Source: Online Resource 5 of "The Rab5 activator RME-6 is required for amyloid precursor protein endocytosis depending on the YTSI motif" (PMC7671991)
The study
The authors express tagged versions of the amyloid precursor protein (APP), a membrane protein, in cultured cells. They test what short sequence motifs in its intracellular tail, and proteins that may act through them, do in its uptake from the cell surface.

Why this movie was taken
It is one of a set of live recordings comparing normal APP with mutants. Here mouse neuroblastoma N2a cells express human APP with an N-terminal (extracellular) myc tag and without the YTSI motif of the tail (label: APP delta YTSI). Living cells were kept cold for 30 min with an Alexa 488-conjugated anti-myc antibody, so that only APP at the surface was labelled (green). Unbound antibody was washed off, warm medium was added and imaging began immediately at 37 °C. Single panel, one focal plane (no z-stack), fluorescence microscope, 1 min intervals over 20 min; no clock is printed. Scale bar 10 µm.

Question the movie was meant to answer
Where is the antibody-labelled APP without YTSI over the 20 min after warming, and does its distribution between cell surface and interior change?

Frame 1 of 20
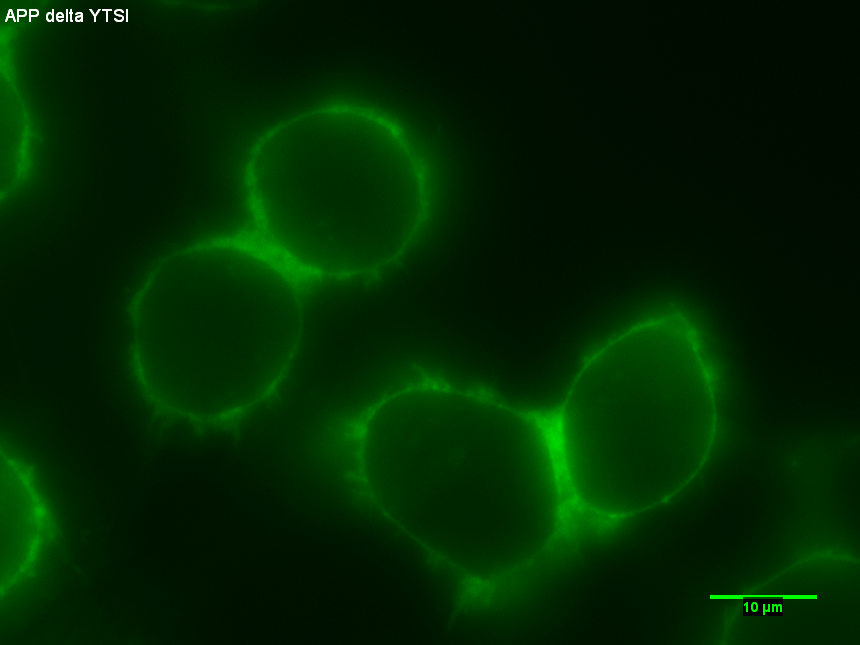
Each of these neuroblastoma cells carries human APP in its plasma membrane, with the myc-tagged ectodomain facing outward and a short tail in the cytosol. Cells normally take surface APP into endosomes, where amyloidogenic cleavage is favoured. Adaptors that read tail motifs help load it into endocytic vesicles; in other work the distal YENPTY motif is the major uptake signal. YTSI, close to the membrane, fits the YxxΦ pattern that AP-complex µ subunits can recognise, and is known as a basolateral sorting signal in polarised epithelial cells. This mutant lacks YTSI but should retain YENPTY, so the experiment asks whether uptake needs YTSI.

At the start of warming, the labelled APP is still almost entirely at the surface, as expected because cold blocks endocytosis. The antibody outlines each cell as a nearly continuous rim and extends along fine, probably filopodial or microvillar, protrusions. The mutant therefore reaches the plasma membrane. Label is strongest where neighbours touch, probably because two membranes and their folds overlap there, although APP enrichment at contacts is possible. The interiors show only a diffuse haze, at least partly out-of-focus surface light, and no clear bright endosome-like puncta. This is the baseline against which internalisation can be judged.

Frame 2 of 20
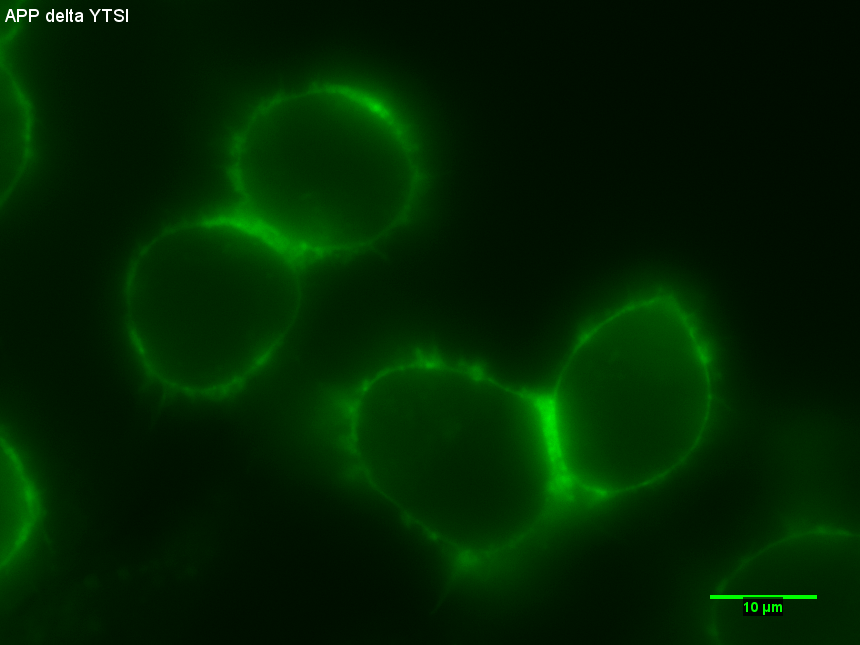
One minute into warming, the labelled mutant APP is still overwhelmingly at the plasma membrane: each cell keeps its rim and labelled protrusions, and no distinct endosome-like puncta have appeared inside. This says little yet about the loss of YTSI. In other cells, clathrin-coated vesicles take roughly a minute to form, and cargo usually needs several minutes to gather in endosomes bright enough to see by widefield microscopy, so even efficient uptake could be invisible here.

The surface itself is mobile. The upper cell of the left pair has become slightly wider and flatter, and its rim is less even, with a brighter stretch on the side away from its neighbour. Rewarmed actin probably lets the cortex and protrusions move again, folding the membrane; antibody-driven clustering of APP is another possibility. The haze inside this cell beside the contact is diffuse and may be tilted or out-of-focus membrane, since the field and probably the focus shifted, so I would not call it internalisation.

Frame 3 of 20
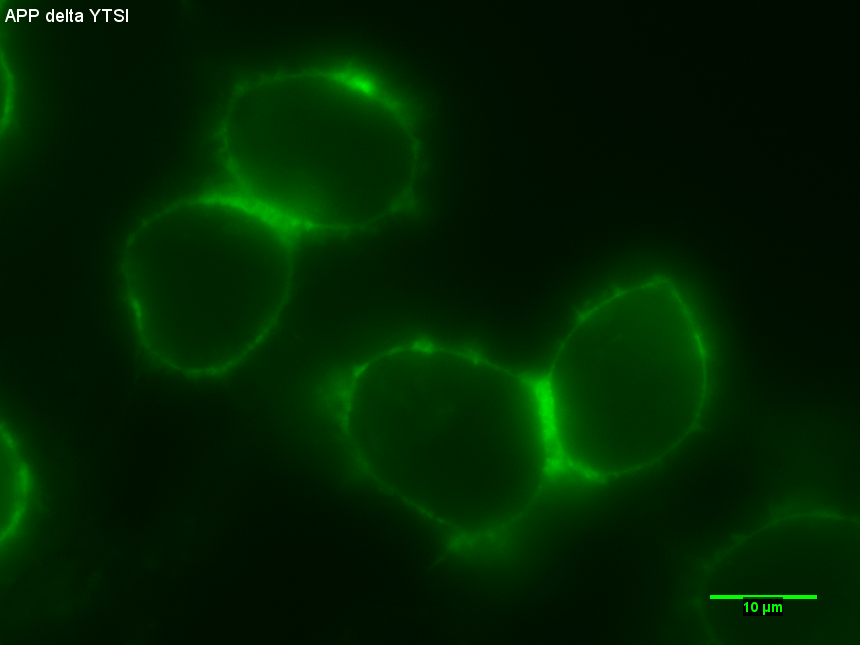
Two minutes into warming, the cells are remodelling their surface while the labelled mutant APP stays mostly on it. The upper cell of the left pair keeps flattening along its contact. On its free side, the broad arc of label has shortened into a brighter patch. Rewarmed actomyosin probably gathers membrane into folds there, carrying APP with it; lateral clustering by the bivalent antibody could add to this, and a focus change could also sharpen the patch. On the left cell of the right pair, a tuft of fine protrusions now appears as a compact knob on the rim, consistent with protrusions retracting or folding down.

These bright spots lie on the cell outline, so they are not evidence of endosomes. No distinct puncta have appeared in the interiors, and the haze beside the left pair's contact remains diffuse. Any uptake so far is below what this widefield view can resolve, and it is still too early to attribute that to loss of YTSI.

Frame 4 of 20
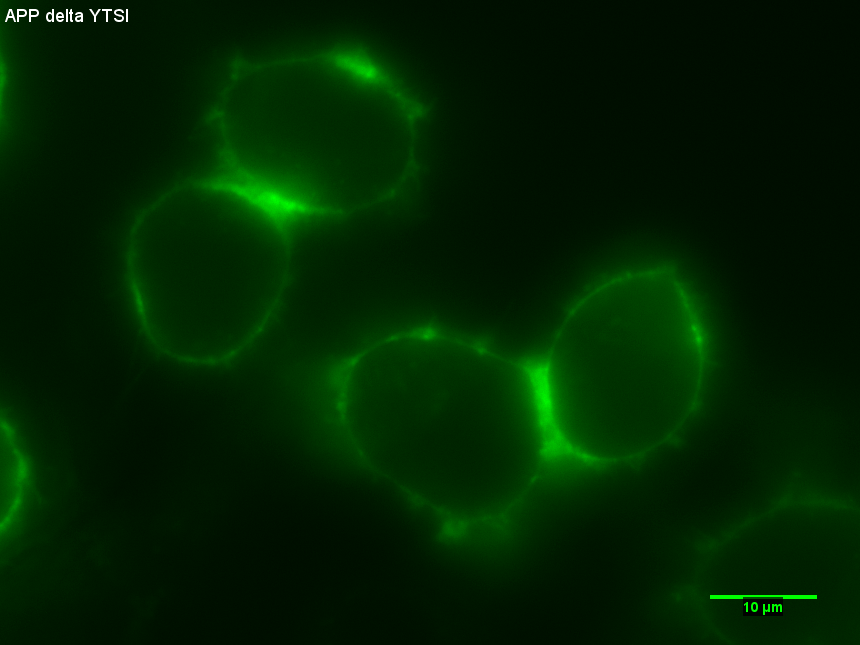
Three minutes into warming, the cells still hold nearly all the labelled mutant APP at the surface, but they are distributing it less evenly along the membrane. At the left pair's contact, the broad band of label has condensed into a brighter, more compact wedge. The two membranes are probably pressing together or folding more tightly as the upper cell settles against its neighbour. APP gathering at the contact is possible, as is a focus change, because the whole field has shifted.

The upper cell keeps the bright patch on its free side, so the patch is more than a one-frame fluctuation, and a small tuft of protrusions now stands out further along that rim. The knob on the left cell of the right pair again bears a fine spike, which weakens my reading of retraction: its protrusions are probably moving in and out of focus.

The interiors show at most faint specks, too weak to call endosomes, so uptake is still not demonstrable.

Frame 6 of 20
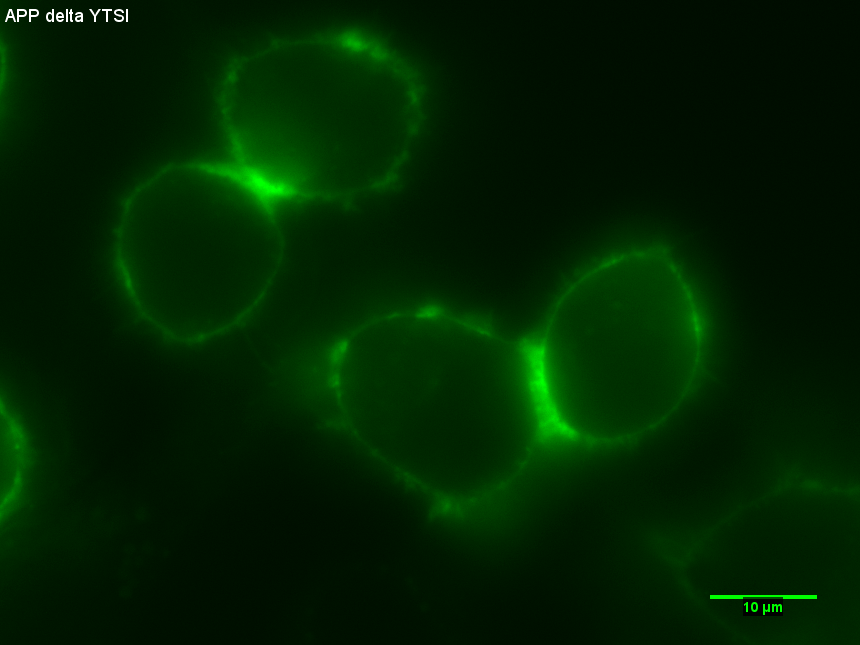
Five minutes after warming, the cells still hold most of the labelled mutant APP at the surface, while the upper cell of the left pair reorganises its membrane and label at its contact brightens by about a quarter. The two membranes are probably pressed or folded most tightly there now. The cell has begun to relax its flattening. Its smooth, thin rim has become ragged and beaded around much of the free edge; the compact patch has loosened into uneven clumps, and the separate tuft has merged into a rough stretch of rim. Its cortex is probably throwing up short folds and microvilli, which stack labelled membrane; antibody-driven clustering or coated-pit gathering could also bead the rim, but cannot be separated from folds here. The neighbour below stays smooth, so the response differs between cells.

In the right pair, the left cell's outer margin has condensed from a blurred zone into a brighter patch, perhaps partly through focus.

The haze inside the upper cell fades smoothly away from the contact, fitting tilted membrane better than endosomes. Interior specks remain too faint to demonstrate uptake. In the study's companion recording of normal APP, a grainy patch is already forming deep in the cytoplasm at this time; none is seen here, so the absence begins to be informative.

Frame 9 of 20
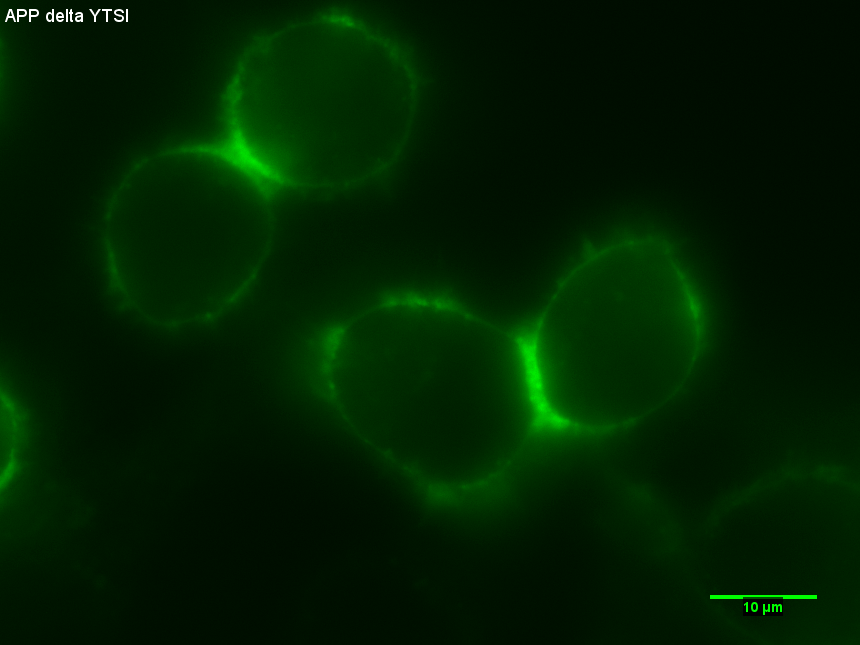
Eight minutes after warming, the cells still keep most of the labelled mutant APP at the surface, while the upper cell of the left pair reverses its flattening. It has become nearly round again, and its ragged free edge has thinned and smoothed away from the neighbour, while label has thickened on the flank beside the contact. The contact itself has dimmed a little and opened from a compact wedge into an oblique band. Cortical actomyosin is probably rounding the cell and drawing folds back in as the two membranes realign. Because the beading faded so readily, temporary folds explain it better than stable APP clusters, though focus may contribute. The smoother neighbour now has a few small beads on its own rim.

In the right pair, the left cell's outer patch has blurred again, so its earlier condensation was probably movement through focus.

The upper cell's haze has weakened rather than resolving into puncta, further supporting out-of-focus membrane. Two tiny specks appeared just inside the lower cell's rim at seven minutes but did not last, so they are weak evidence of uptake. Slow or limited uptake is plausible, but dim endosomes could escape this single plane.

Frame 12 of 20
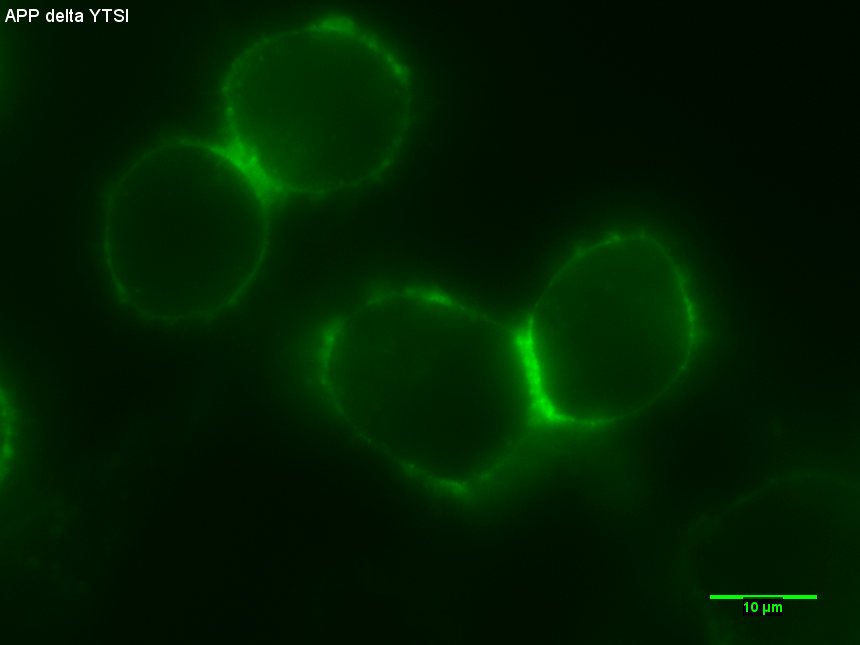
Eleven minutes after warming, the cells still keep the labelled mutant APP mainly at the plasma membrane, but small puncta now recur just inside it. In the upper cell of the left pair, several lie about 1 to 1.5 µm inside the rim on the flank beside the contact and are seen there in successive minutes. In the lower cell, a single punctum about 1.3 µm inside the rim, on the side away from the contact, showed at nine minutes and again at eleven. These could be early endosomes carrying antibody-bound APP, perhaps loaded through the retained YENPTY motif; inward folds or obliquely seen microvilli would look similar.

The upper cell stays nearly round while it redistributes label along its surface. The thick label on the flank beside the contact thins into separate beads, a brighter stretch builds on the opposite free edge, and beads return to the outer rim. Actin-driven folds are probably dissolving in one place and forming in another; lateral flow of APP or tilting of the cell could contribute.

The left contact has dimmed by about a fifth and become mottled, probably through looser folding, focus or bleaching, whereas the right pair's contact stays compact and bright. The few puncta are too faint to account for the dimming, so uptake remains slow or limited.

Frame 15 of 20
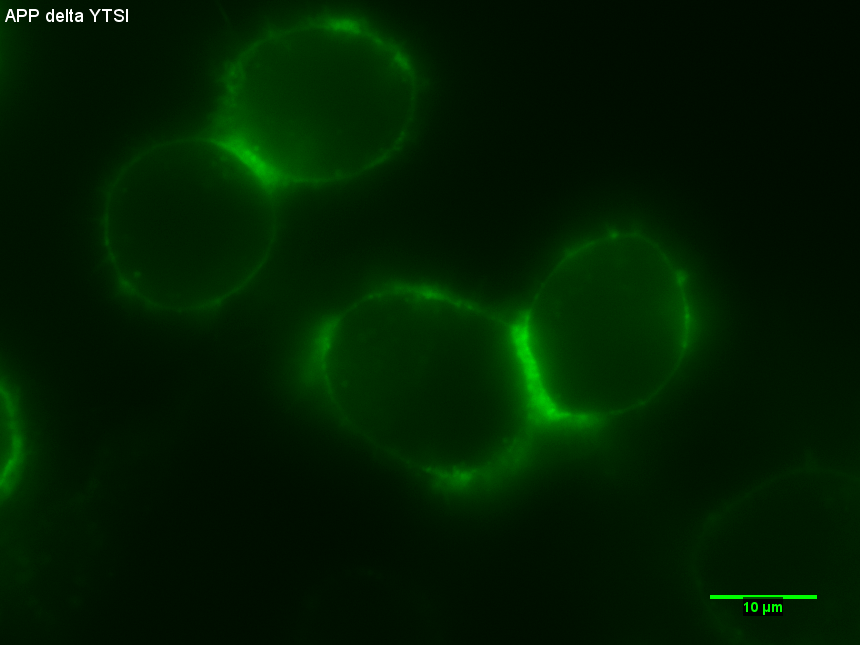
Fourteen minutes after warming, the cells still hold most of the labelled mutant APP at the surface, but the case for limited uptake has strengthened. In the lower cell of the left pair, a punctum on the side away from the contact has been present every minute since eleven minutes, lies about 1.5 µm inside the rim and has grown brighter. A second, fainter one has kept its place inside the same cell's flank for three minutes. Persistence at that depth fits peripheral early endosomes carrying antibody-bound APP better than a fleeting fold, although a stable invagination would look similar. Fine specks also lie just inside the rim of the right pair's left cell, but they are dimmer and closer to folded membrane.

The upper cell of the left pair has flattened again. Its rim beside the contact has spread into a broad, grainy zone, probably ruffled membrane tilting through focus, with small puncta still recurring just inside it, while the contact has become more compact. The right pair's contact stays bright, and the few puncta represent little of the labelled pool. In the companion recording of normal APP, a cluster of puncta deep in the cytoplasm is obvious by this time; no such cluster has formed here.

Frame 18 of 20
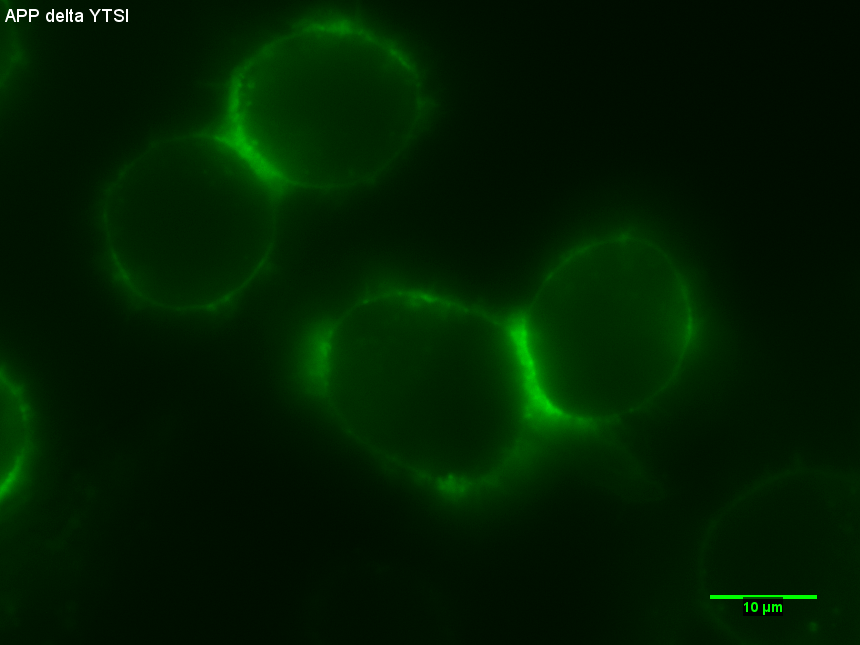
Seventeen minutes after warming, the cells still keep the labelled mutant APP mainly at the surface, with a little more evidence that some has entered. The dim cell at the edge of the field now shows a round, distinct punctum and smaller companions several micrometres inside its rim; the punctum was blurred a minute ago and has come into focus. A lateral fold could not lie so deep in a plane where the rim is sharp, so this is probably an endosome, although membrane above or below the plane is possible. The persistent punctum in the lower cell of the left pair disappeared by fifteen minutes, probably by leaving the focal plane.

The upper cell's grainy zone has tightened into a bright rim continuous with the contact, probably as ruffled membrane was drawn in or turned edge-on. Puncta 1 to 1.5 µm inside this flank were most numerous at sixteen minutes; they could be peripheral endosomes or residual folds. Its opposite rim has dimmed and bears a small tuft of protrusions.

In the right pair, the left cell's lower margin has gathered into a compact tuft, and a faint, looped process has extended beyond the contact. The contact remains bright, and no perinuclear cluster of label has formed, consistent with slow or limited internalisation.

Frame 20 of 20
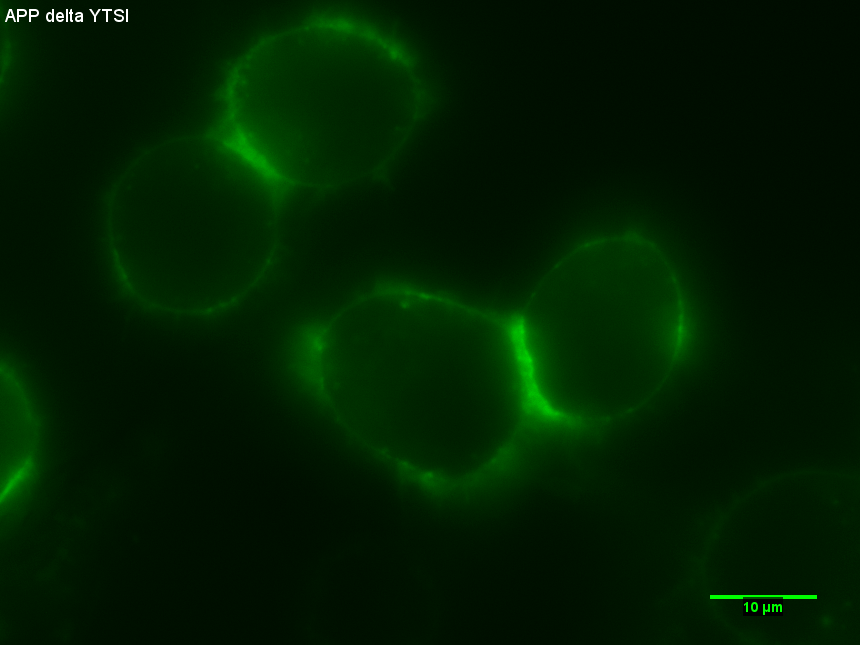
Nineteen minutes after warming, the cells still hold most of the labelled mutant APP at the plasma membrane, and both pairs keep a bright contact. A minority of label is probably inside. The dim cell at the edge of the field keeps the same round punctum and smaller companions well inside its rim, so they have lasted at least three minutes and are the best candidate endosomes so far. In the right pair, the left cell has a punctum about 1.2 µm inside its upper rim that has brightened over the last two minutes, where fainter spots had come and gone; it may be a peripheral endosome, although an inward surface fold could look the same.

The surface keeps moving: the upper cell's rim beside the contact has loosened again into grains, and the tuft under the right pair's left cell has spread along its margin. The faint looped process faded within a minute, by retraction or loss of focus.

The cells have built no perinuclear cluster, whereas cells with normal APP in the companion recording hold a bright one by now. The comparison fits slowed uptake without YTSI, but it rests on one field each, and dim endosomes could be missed here.

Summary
APP is a membrane protein whose cytosolic tail carries motifs that endocytic adaptors can read. This mutant lacks YTSI but should retain YENPTY, the major uptake signal in other work. At 0 min, antibody-labelled APP outlined the neuroblastoma cells and their fine protrusions, so the mutant reaches the surface. After warming, the cells remodelled that surface while keeping most visible label on it. In the left pair, the upper cell flattened by 2 min, roughened at 5 min, rounded by 8 min and flattened again by 14 min; patches and beads of label formed and dispersed along its rim, probably because actin-driven folds stacked membrane. Label at its contact peaked at 5 min and then declined, while the right pair's contact stayed bright. From about 9 min, small puncta recurred 1 to 1.5 µm inside the rims; one in the left pair's lower cell lasted from 11 to 14 min. From 16–17 min, a dim cell at the edge of the field showed distinct puncta several micrometres inside. No perinuclear cluster formed, which fits slow or limited uptake.

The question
The labelled mutant APP remains mainly at the plasma membrane for the 19 min sampled, with only a small part reaching the interior. Frames 1, 9 and 20 show the persistent rims and contacts; frames 12–15 (lower cell of the left pair) and 18–20 (edge cell) show the best candidate endosomes. Distribution changes more along the surface than from surface to interior. The study's companion recordings give the comparison. Normal APP forms a grainy patch deep in the cytoplasm by about 5 min and a clear cluster by about 11 min; graininess deep in the cytoplasm more than doubles there, but is almost unchanged here. APP without NPTY, or without both motifs, also stays mainly at the surface. This supports slowed uptake when YTSI is lost, but each condition is one field, with different display levels, and one widefield plane could hide dim endosomes. Other work is mixed: YTSI supported uptake of an APP–transferrin receptor chimera, yet mutating its tyrosine alone did not disrupt APP endocytosis (PMC5077117).

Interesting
First, contacts keep strong label while several free rims dim, notably in the lower cell of the left pair. APP might be held there by binding across cells, which is thought to underlie its adhesive properties (PMC4253958), but overlapping membranes could suffice. I have low confidence in enrichment. Normalise APP to a membrane dye, and pair expressing with non-expressing cells.

Second, the lower left cell's free rim loses about a third of its brightness without a matching rise in internal puncta. The normal-APP field darkens too, so bleaching or antibody loss is likely to contribute; ectodomain shedding, which would release the myc tag with its antibody, is speculative. Use fixed-cell time points, measure myc-tagged APP fragments in the medium and inhibit ADAM10.

Third, the upper left cell repeatedly flattens and rounds while its neighbour changes little. I am confident of the shape changes, less so of their cause: recovery from cold, cortical contractility or antibody crosslinking, which promotes APP uptake to lysosomes in another neuronal cell line (PMC4501290). Test with a membrane dye, myosin II inhibition, and Fab fragments or no antibody.

